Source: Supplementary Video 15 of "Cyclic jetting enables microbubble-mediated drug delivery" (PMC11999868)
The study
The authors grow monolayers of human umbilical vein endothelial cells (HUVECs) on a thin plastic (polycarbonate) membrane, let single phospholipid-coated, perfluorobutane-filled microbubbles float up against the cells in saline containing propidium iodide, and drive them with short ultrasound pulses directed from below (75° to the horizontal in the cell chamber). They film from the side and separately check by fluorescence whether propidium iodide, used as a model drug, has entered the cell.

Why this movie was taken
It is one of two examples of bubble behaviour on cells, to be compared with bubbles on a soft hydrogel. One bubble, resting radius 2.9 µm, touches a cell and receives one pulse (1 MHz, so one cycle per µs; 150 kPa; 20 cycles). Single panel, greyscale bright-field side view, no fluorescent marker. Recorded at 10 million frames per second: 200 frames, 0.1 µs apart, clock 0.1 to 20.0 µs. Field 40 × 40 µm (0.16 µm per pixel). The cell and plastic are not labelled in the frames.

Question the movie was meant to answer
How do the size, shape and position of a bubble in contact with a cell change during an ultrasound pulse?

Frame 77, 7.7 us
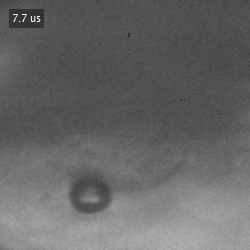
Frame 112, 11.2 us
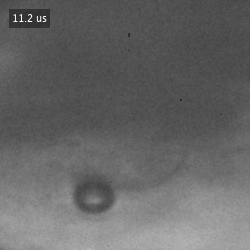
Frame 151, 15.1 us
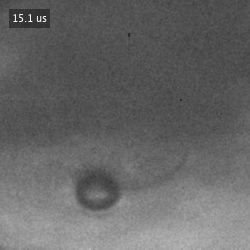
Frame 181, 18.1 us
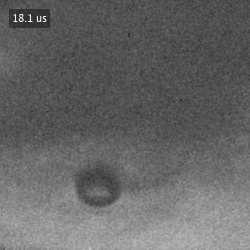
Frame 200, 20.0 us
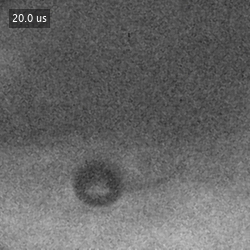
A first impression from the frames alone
A gas point or neck stretches toward the cell and outlasts a whole cycle. Seen: at 12.6 and 13.1 us a dark neck or cap joins a round bubble body, now displaced toward the saline, to the cell side. At 13.7 and 14.8 us the cell-facing wall is pointed, and a pointed shape returns at 17.7 us. Surface tension would be expected to smooth a free gas point quickly, so something must remake or hold it. Inference: three possibilities are a jet that crossed the gas and drew it into the cell, a crest of the surface mode, or the lipid coat adhering to the plasma membrane and being tugged as the body pulls away. The last would load the membrane in tension, a different route to rupture from pushing.

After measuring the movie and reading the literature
Cell-side cap lingers on one jetting bubble
One ultrasound-driven bubble kept a small dark cap on its cell-facing pole for about two ultrasound cycles; similar caps on a soft gel and on the free side of another bubble show that a cell is not needed to make one, but what makes this one is untested.

A coated microbubble resting on a blood-vessel cell was filmed through one ultrasound pulse. The first reader saw a dark point on its cell-facing pole and asked whether the bubble was stuck to, and tugging, the cell membrane. That question cannot be settled here: neither coat nor membrane is labelled, adhesion was not blocked, and I saw one episode in one bubble.

The point is real for part of the stated time. Frames 120-122 are plain; after the collapse at 123, dark material lies on the cell side, and a narrow cap follows to about 147. At 142 the outline reaches 2.7 um beyond its inscribed circle, against 0.3-0.6 um in 3 of 3 matched earlier frames. The earlier part, 126-132, rests mainly on shape: two measures show no difference at 132 and one does. The cap survives two collapses, so it does outlast a cycle. Continuity to 177 is not supported: 156-161 look round, though scattered noisy frames (155, 168, 170, 182) again measure long.

The one onset coincides with a jet the authors mark as entering from the cell side. That is suggestive only: of five away-from-cell half-cycles, one starts a cap, one clearly does not, and the others overlap the episode or are ambiguous.

The other movies show what is not required. On hydrogel, Video 4 has a stub or blob on the substrate-facing pole in several cycles, though not continuously. On a cell, Video 3 has a blob, teardrop and later a separate pulsating satellite on the saline side. So 2 of 5 movies show a persistent cap or fragment where no cell is touched. Yet 0 of 3 other cell bubbles show a persistent cell-side cap, so it is not a regular feature of bubbles on cells.

My best reading, about 60%, is gas or coat left at the pole by a strong collapse. A mode crest alone fits less well because the cap is narrow and present in both halves of the two-cycle rhythm. Adhesive tugging, about 10%, keeps one point in its favour: the tip stays within 4-6 px for 1.3 us while the lower edge travels about 11 px.

The paper prints the cap and the Video 3 satellite without labels, and I found no discussion of them in the parts read and searched. What is left as new is small: the duration and near-fixed tip of one cap.

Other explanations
Crest or conical lobe of the l = 1 mode, alone or with the coat (about 18%). For: the paper describes conical collapse before jets; elongation recurs near 144 and 164; raised excess at 155, 168, 182 may be mode shape. Against: the cap is narrow and present in both halves of the two-cycle rhythm (126-132 and 136-142). Predicted mode phase was not modelled.
Coat adhering to the plasma membrane and tugged (about 12%). For: tip within 4-6 px at 136-149 while the lower edge travels about 11 px. Against: no cap in the first 12 cycles of the same contact; 0 of 3 other cell bubbles show a persistent cell-side cap; equivalents on hydrogel and on a free pole; flotation contact, no targeting ligand found in the text read. Caveats: the hydrogel carries an RGD peptide, which should not bind this coat (inference); finding caps elsewhere shows adhesion is unnecessary, not that it is absent here.
Jet TOWARD the cell dragging gas into it (about 7%). For: such a jet is seen at 113-114, and the cap follows within about 1 us. Against: 116-122 are smooth.
Overlap, defocus or debris (about 3%): against, it changes with bubble phase and is absent just before 123; no second view exists.

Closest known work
Nearest opened: PMC11999868, the source. Same movie and figure; alternating jets and conical collapse are reported and the cap is printed unlabelled. Left as new: only the cap's duration (about 2 cycles) and nearly fixed tip in one bubble.
PMC10945333 (opened by keyword): in vivo bubbles deform vessel walls; states it cannot resolve microjets or fragmentation.
Not opened, abstract openings only: PMC13028647 (surface modes then cleavage of uncoated air bubbles, R0 25-82.5 um, 16.6 kHz); PMC10565720 (cell strain beside a microbubble).
From memory, untested: published work on lipid shedding from oscillating coated bubbles and on coat release by non-spherical oscillation. Seven searches did not return it, so absence from my searches is weak evidence of novelty.

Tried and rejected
Outline segmentation misses the cap at 124-132 and fails on several expanded frames (98-111, 129-130) and late collapses; those were not used. Fixed-box contrast gave no difference at 132. Row-width top edge gave no difference at 126 and 132. Automated excess in Video 3 after about frame 132 is invalid because the crop cuts the bubble. Persistence to 177 not supported. My first version overstated lower-edge travel (17 px includes halo) and counted Video 10 as a repeat; both are corrected.

